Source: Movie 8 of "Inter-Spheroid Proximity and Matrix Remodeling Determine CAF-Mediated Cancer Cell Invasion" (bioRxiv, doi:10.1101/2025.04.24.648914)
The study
The authors embed spheroids of human MCF7 luminal breast cancer cells and human 19TT breast CAFs in 3 mg/ml collagen-I gel, film them live, and test the effect of the matrix metalloproteinase inhibitor Batimastat (BB-94, 30 µM).

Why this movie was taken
It belongs to the inhibitor experiment on one MCF7 spheroid and one CAF spheroid placed near each other. Red is mCherry in MCF7 cells; white is H2B-GFP, marking CAF nuclei only; green is collagen fibres seen by reflection. Single merged panel, confocal, 10x. The movie list says Batimastat-treated, but the text cites Movies 8 and 9 together for inhibitor and vehicle control, and the listed captions may be mixed up, so the treatment is unsure. Listed as 48 h; the methods give 2 h intervals, which does not fit 16 frames, so the frame interval is unsure. No clock is printed. The scale bar is unlabelled, about 100 µm if the full 849 µm field is shown.

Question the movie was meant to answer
How do the MCF7 spheroid, the CAFs and the surrounding collagen change over time under this condition?

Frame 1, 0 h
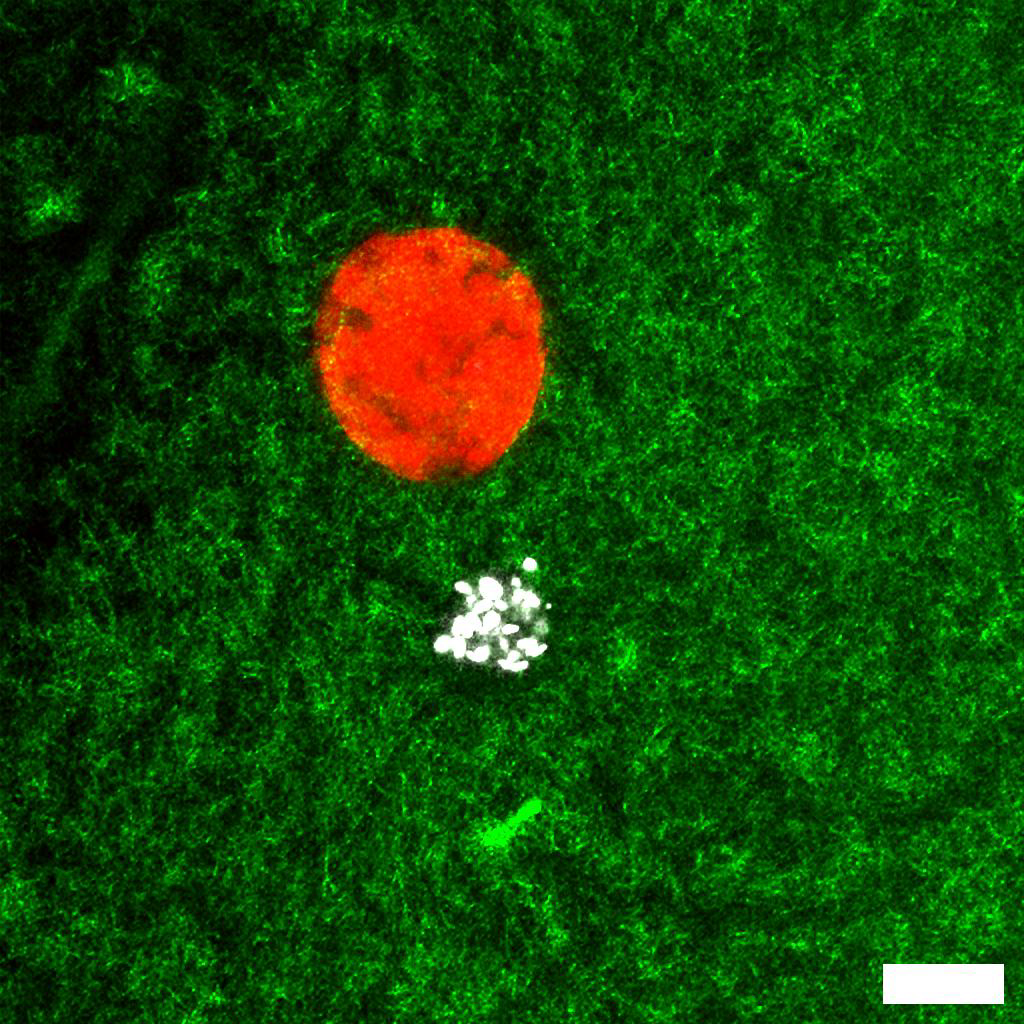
Two cell populations with opposite habits share one collagen-I gel. MCF7 cells are luminal epithelial cancer cells, held together by E-cadherin junctions; in a related spheroid model, adding fibroblasts enabled them to enter the matrix (PMC8375131). CAFs are contractile mesenchymal cells that usually leave a spheroid one by one, gripping fibres through integrins, pulling them into aligned bundles and cutting paths with matrix metalloproteinases, including membrane-bound MT1-MMP. Such tracks can let cancer cells follow. Batimastat blocks metalloproteinases and does not target actomyosin directly, but the two are not fully separable: another broad inhibitor, GM6001, reduced gel contraction by CAFs (PMC2816649). The experiment asks how much of CAF escape, matrix remodelling and MCF7 invasion needs proteolysis; whether this spheroid received the drug is uncertain.

At the start, neither population has clearly invaded. The MCF7 cells form a compact, smooth-edged spheroid about 200 µm across, with no mCherry-positive strands entering the gel; its few dim patches may be gaps or weakly expressing cells. Some 80 µm away, a few dozen CAF nuclei remain packed in a cluster about 90 µm wide, with one rounded nucleus at its edge facing the MCF7 cells. H2B-GFP cannot reveal CAF protrusions, so bodies may already reach farther. The collagen is a fine, mostly randomly oriented mesh, with no aligned bundle bridging the spheroids, so traction has probably not yet reorganised it appreciably.

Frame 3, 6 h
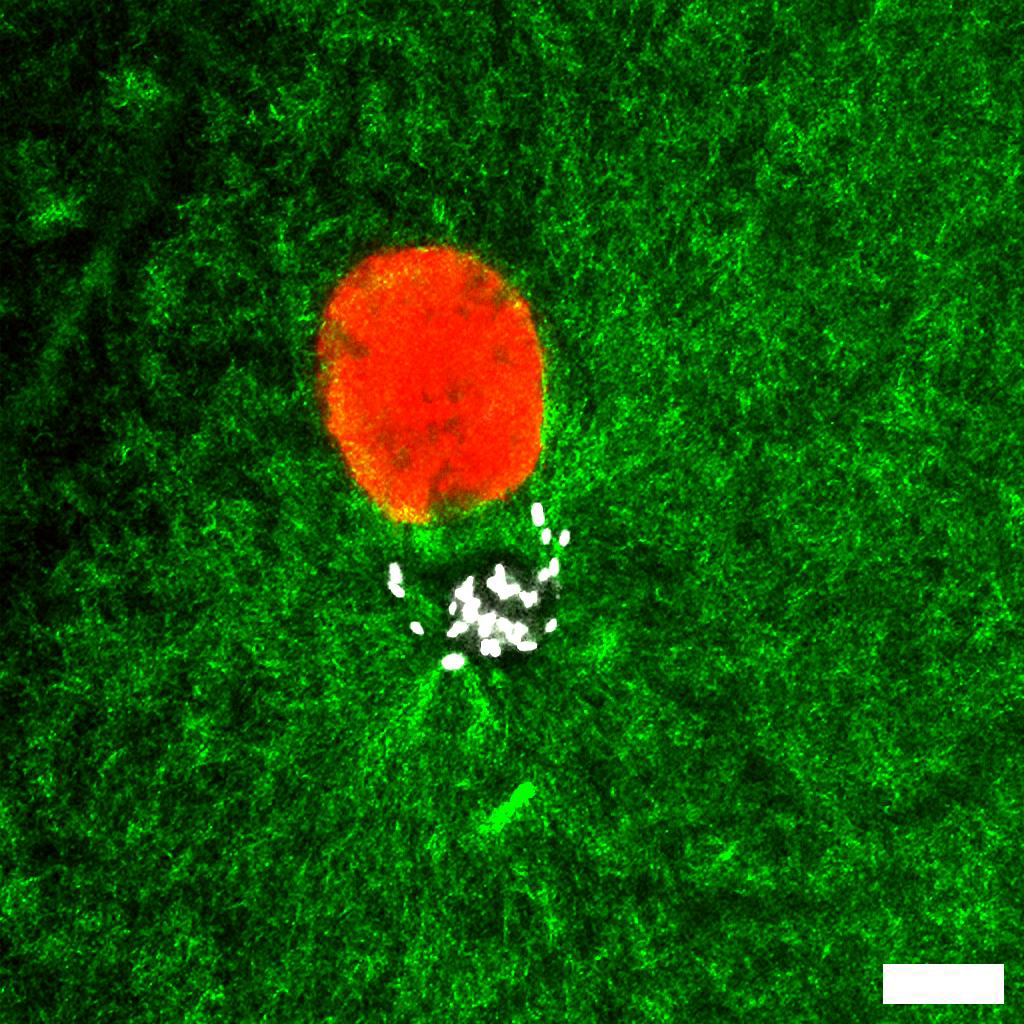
The CAFs are now contracting the gel, and the MCF7 spheroid is being pulled along with it. Collagen has drawn into dense bundles radiating from the far side of the CAF cluster, and it brightens between the two spheroids and along the near flank of the MCF7 mass. A bright inclusion in the gel beyond the CAFs moves about 15 µm toward them while the MCF7 spheroid approaches from the opposite side, so this is convergence on the CAFs, not stage drift. The MCF7 edge facing the CAFs advances about 35 µm and the far edge only about 15 µm, so the spheroid stretches toward them. Its margin stays smooth, which suggests passive deformation through the matrix, not invasion.

CAF escape comes later: nuclei first gather at the cluster's rim, then between 3 and 6 h several leave, mostly in files along its sides, and one nearly reaches the MCF7 surface. The dark halo around the cluster may be CAF bodies, displaced collagen or degraded collagen. Contraction shows the CAFs are mechanically active but does not reveal the treatment: metalloproteinase inhibition can weaken CAF gel contraction (PMC2816649), yet how strongly these CAFs would pull without it is unknown here.

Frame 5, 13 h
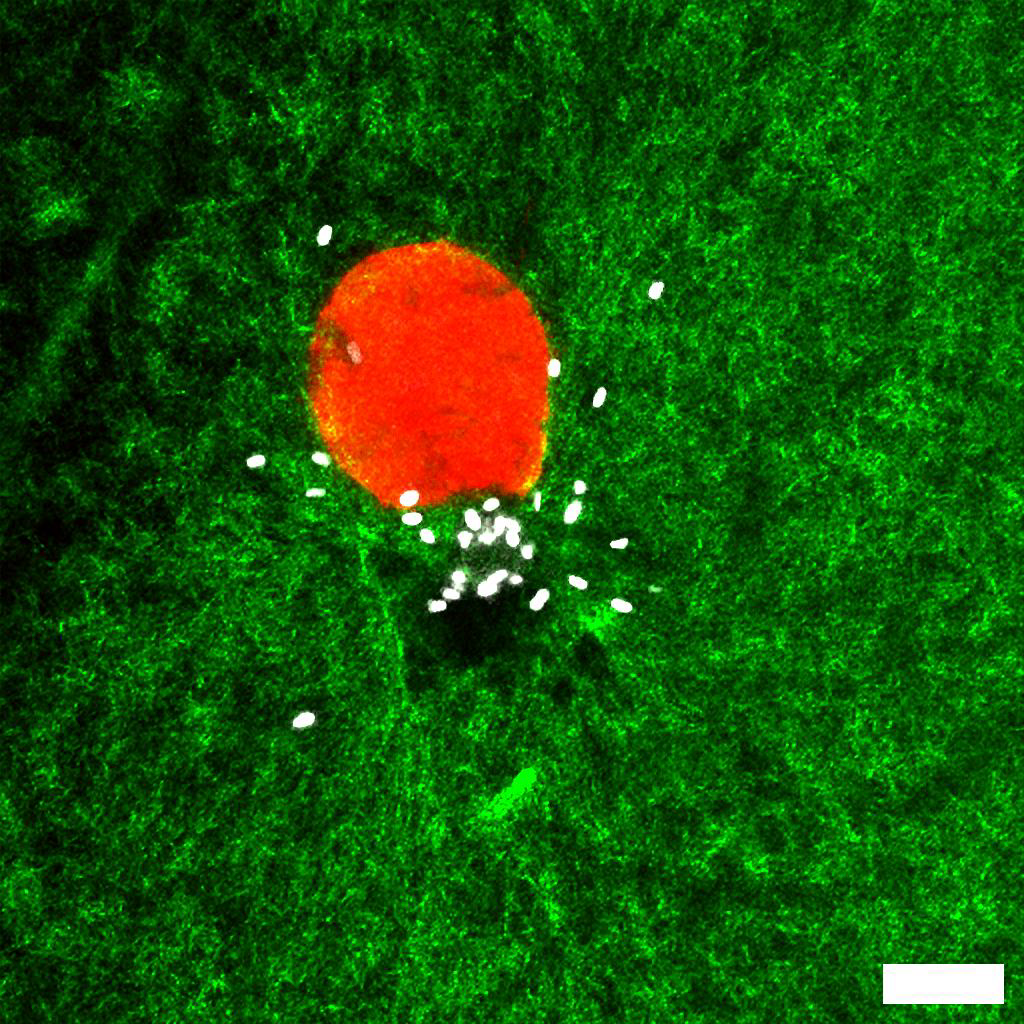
The CAFs have shifted from pulling mainly as a group to dispersing, and what remains of their cluster moves about 55 µm toward the MCF7 spheroid until the two nearly touch. The radiating bundles on its far side fade, so the CAFs probably lost anchorage there while pull from the MCF7 side persisted. A collagen-poor void now lies where the cluster sat; displacement alone could leave it, though proteolysis may contribute.

Individual CAFs travel along the MCF7 flanks, and by 13 h two nuclei lie level with its far half or beyond. Another leaves the opposite way, roughly along an earlier bundle. A dim nucleus inside the MCF7 outline may be a CAF over the surface or one that has entered.

The MCF7 spheroid becomes rounder, mainly by widening about 14 µm while its long axis shortens only about 5 µm. The stretch holds through 10 h and is just beginning to relax, so pull on the spheroid has not simply ended; the widening could be sideways traction from flanking CAFs or spreading of the cells. Despite CAF contact, no clear MCF7 strands enter the gel. CAF escape alone does not settle the treatment, since CAFs can squeeze through pores without proteolysis.

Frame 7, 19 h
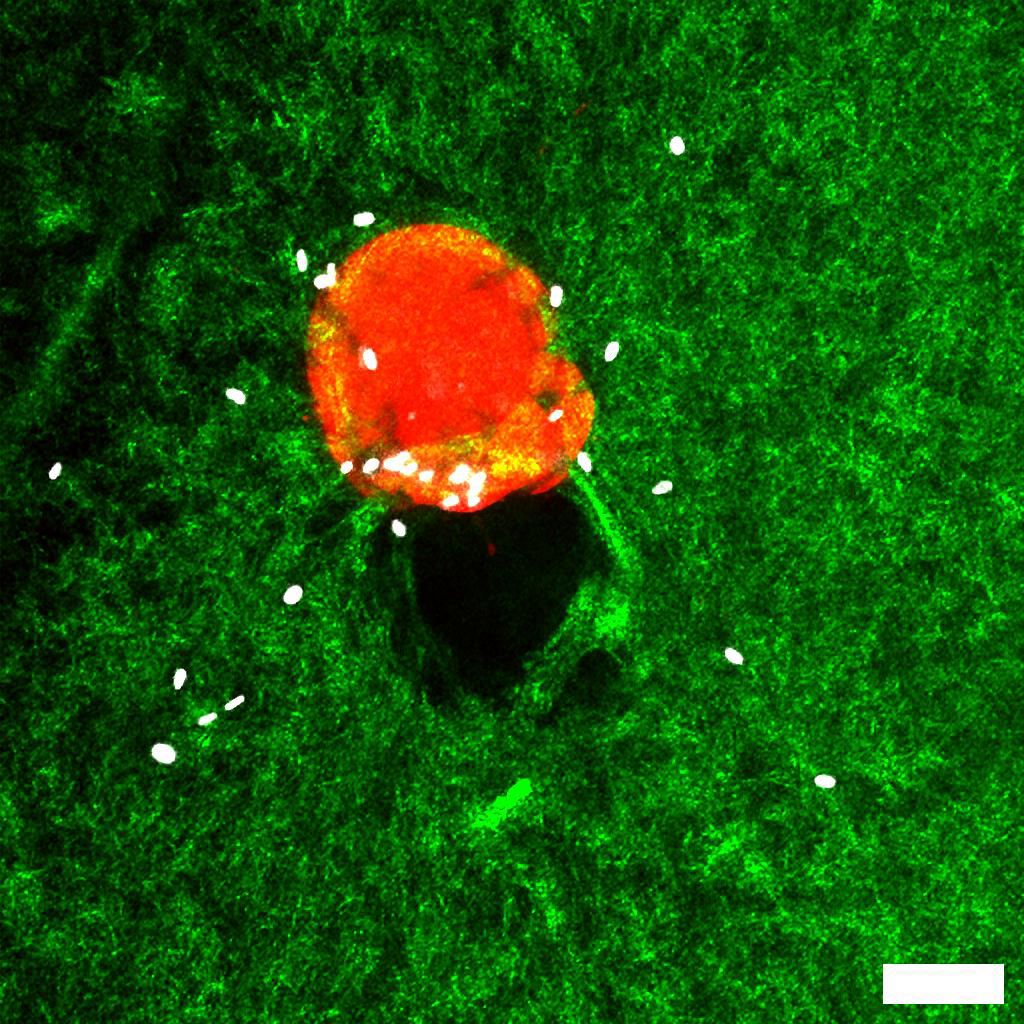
The CAF and MCF7 compartments have merged while the gel between anchorage sites gives way. By 16 h the shrinking CAF cluster is pressed against the MCF7 surface; by 19 h roughly a dozen CAF nuclei lie in a band inside the MCF7 outline. MCF7 cells have probably spread around the CAFs as the CAFs pulled inward, although CAFs above or below this optical plane would look similar. A smooth MCF7 lobe, about 40 µm deep, also bulges from one flank between 16 and 19 h. This is collective reshaping; no clear strands enter the gel.

The void sharpens and widens to about 140 µm, with dense collagen along its sides. Beyond its far rim the gel inclusion moves back about 8 µm, roughly twice the shift of the distant gel, a modest recoil as tension is lost. Tearing or detachment therefore fits the opening, though proteolysis could have weakened the matrix. The far MCF7 edge is different: it advances 10-15 µm while the collagen just outside it shifts slightly the other way, so MCF7 cells are probably spreading there as a smooth front, not recoiling.

Other CAFs keep dispersing, some over 200 µm, while several gather around the far MCF7 margin.

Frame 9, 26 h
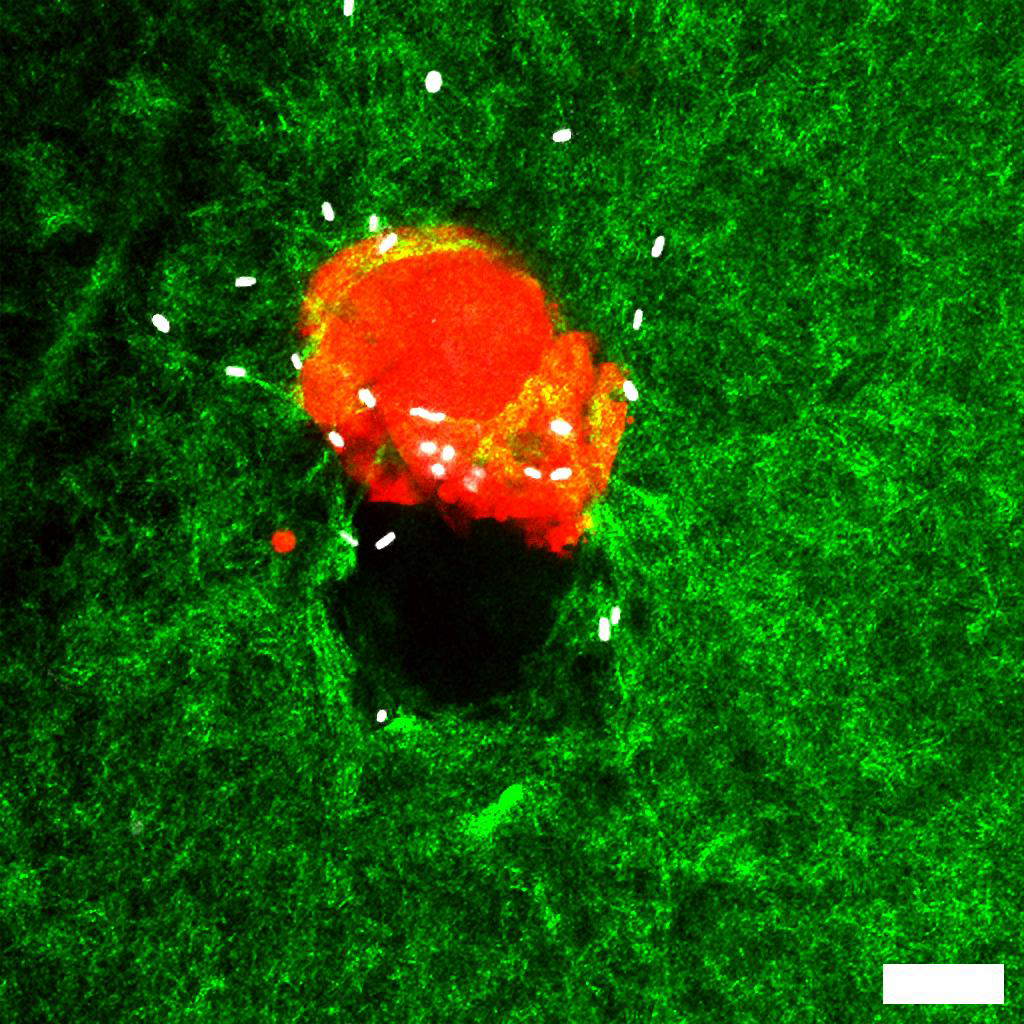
The MCF7 mass is now losing its smooth, cohesive outline as CAFs spread within it. The packed CAF band thins, and by 26 h its nuclei lie scattered through the base and side lobe, one elongated along the border of the dense core. CAF pulling probably helps split the lobe, which widens, then divides at a cleft. At the void, MCF7 cells advance beyond the CAFs by about 35 µm at one corner, and the edge turns ragged. This is mostly spreading into open space, not invasion through intact collagen. Collagen reflection overlapping the lobes suggests thin cell layers over or under fibres.

The void widens to roughly 190 µm. A thick bundle joining one corner of the MCF7 mass at 22 h thins to a faint line by 26 h but still spans the gap, so it has probably slackened, lost fibres or shifted partly out of focus; rupture is not shown. Fibres fan from the opposite corner.

One round MCF7 cell appears about 70 µm out in the gel and stays put, so it may be shed, carried or newly in focus; migration is unproven. Treatment remains unresolved.

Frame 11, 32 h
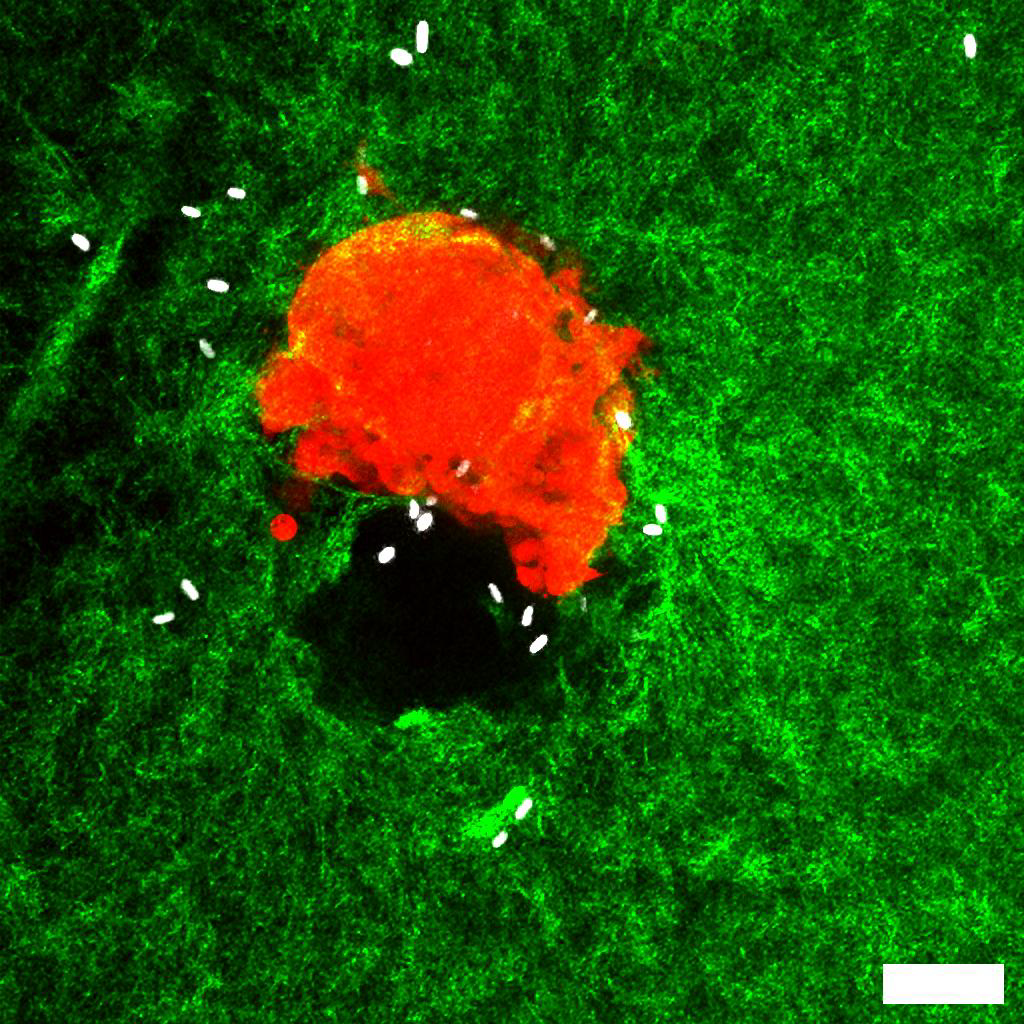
The MCF7 mass now sends its first clear projection into collagen on the side away from the void. By 32 h an mCherry-positive, tapered strand about 40 µm long lies beyond its far margin beside a CAF nucleus. A dim CAF nucleus was near that spot at 29 h, before the strand was evident, so MCF7 cells may be following a CAF along a track or being towed. The strand looks nearly separate from the mass and appears in one frame, so a fragment carried by the CAF remains possible.

MCF7 lobes spread 30-35 µm on one flank and at the void corner, while the border between dense core and lobes blurs, probably as cells rearrange. Most CAF nuclei leave the base, and several now lie at or over the void, presumably on supports outside this plane. A taut bundle tethers the base at 29 h; by 32 h fibres curve along the MCF7 edge. Collagen brightens beside the opposite flank near CAFs, suggesting continued traction. The isolated round MCF7 cell barely moves, arguing against active migration.

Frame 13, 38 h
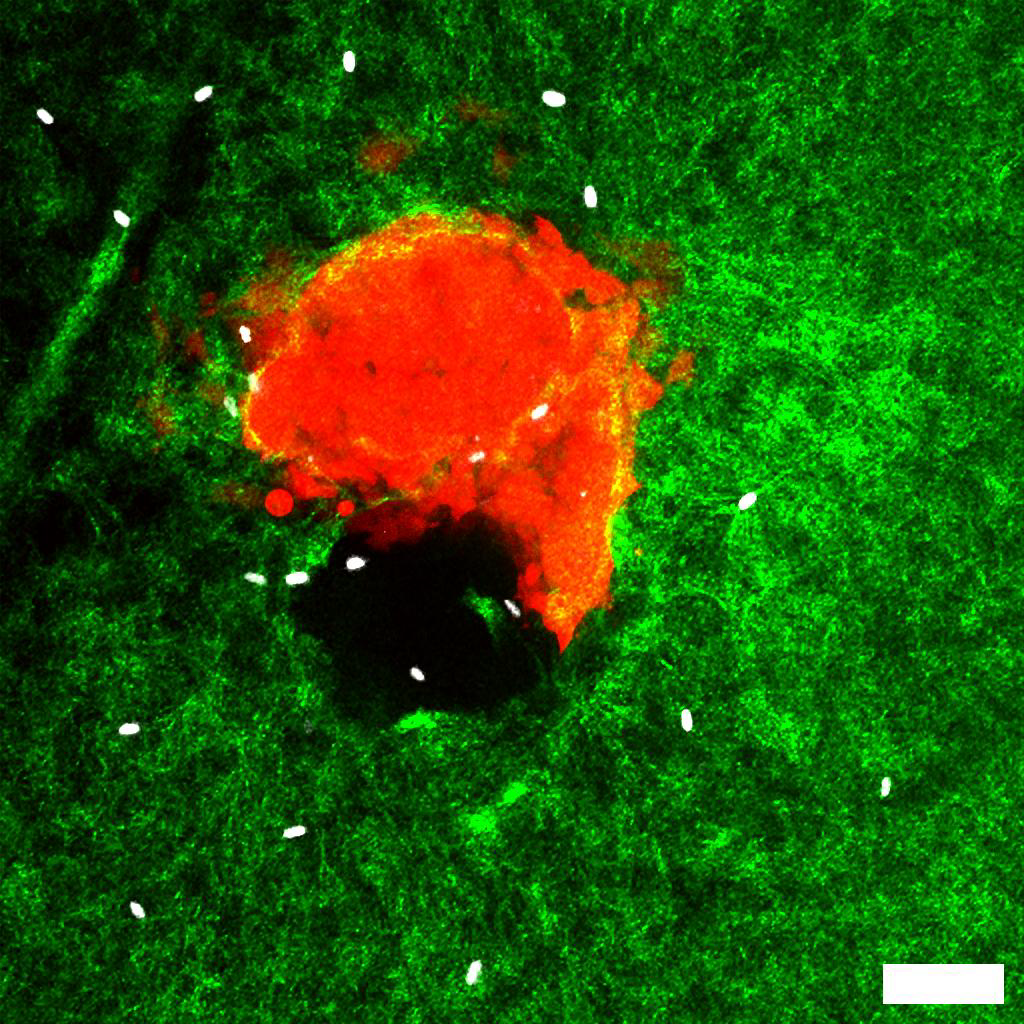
The MCF7 cells now disperse on several sides. Dim mCherry patches collect close to the far margin and both flanks by 35 h, then reach 70-90 µm out by 38 h. Collagen in the distant gel keeps its texture, so a focal shift of the whole field does not explain them. Their blur suggests cells above or below this plane, so connections to the mass could be hidden. The patch by the 32 h strand persists after its companion CAF nucleus leaves, arguing against a fragment simply carried by that CAF. Several CAF nuclei sit among the flank patches, so CAF-opened paths remain plausible.

At the void corner, the MCF7 lobe extends about 45 µm, nearly all after 35 h, tapering to a point where collagen fibres converge. It is probably gripping, or being pulled along, a tensed bundle. Cells also spread thinly over the void, which barely widens, so the gel has largely stopped giving way. The core-lobe border, blurred at 32 h, is distinct again.

CAFs spread through the gel, one at the end of a collagen-poor channel beside an older bundle. This hints at proteolysis, but displaced fibres could look the same.

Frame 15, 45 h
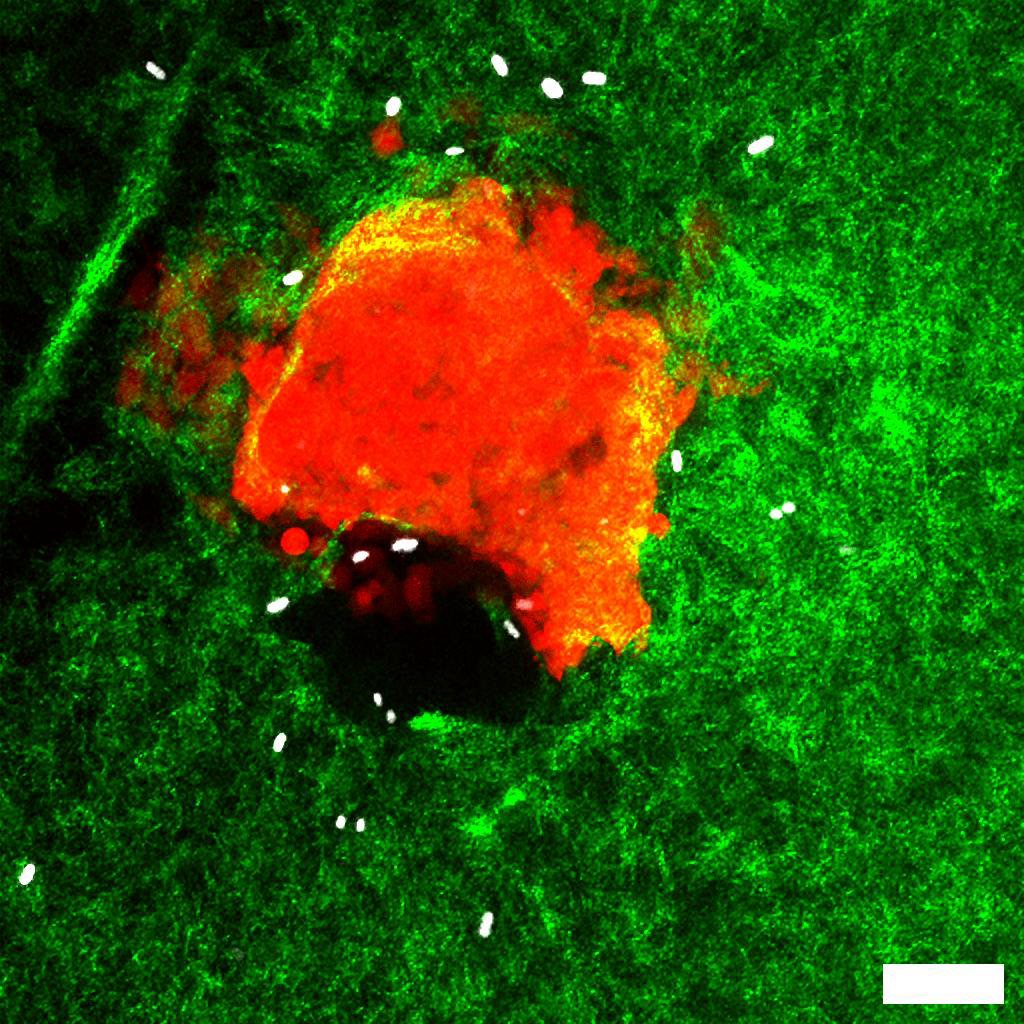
The MCF7 mass is now expanding on nearly every side, and cancer cells have become established in the gel. On one flank, the dim patches of 38 h become discrete, elongated mCherry-positive cells by 42 h and a dense field by 45 h, reaching about 100 µm out. A collagen band lies along that flank with MCF7 cells outside it, suggesting that cells have passed its fibres, through or around this plane. The far margin advances about 25 µm, and the void-corner lobe changes from one point to a broad, ragged front, so traction is no longer focused on one bundle. MCF7 cells also extend about 70 µm into the void, whose far rim holds still. The isolated round cell shifts about 35 µm along with the spheroid base, so it is probably pushed or towed.

CAFs appear to be dividing: two single nuclei at 42 h are replaced by close pairs of small nuclei at 45 h. Many nuclei crowd beyond the far margin at 42 h, then thin out, so movement through the focal plane also changes the count. Invasion alone does not settle the treatment.

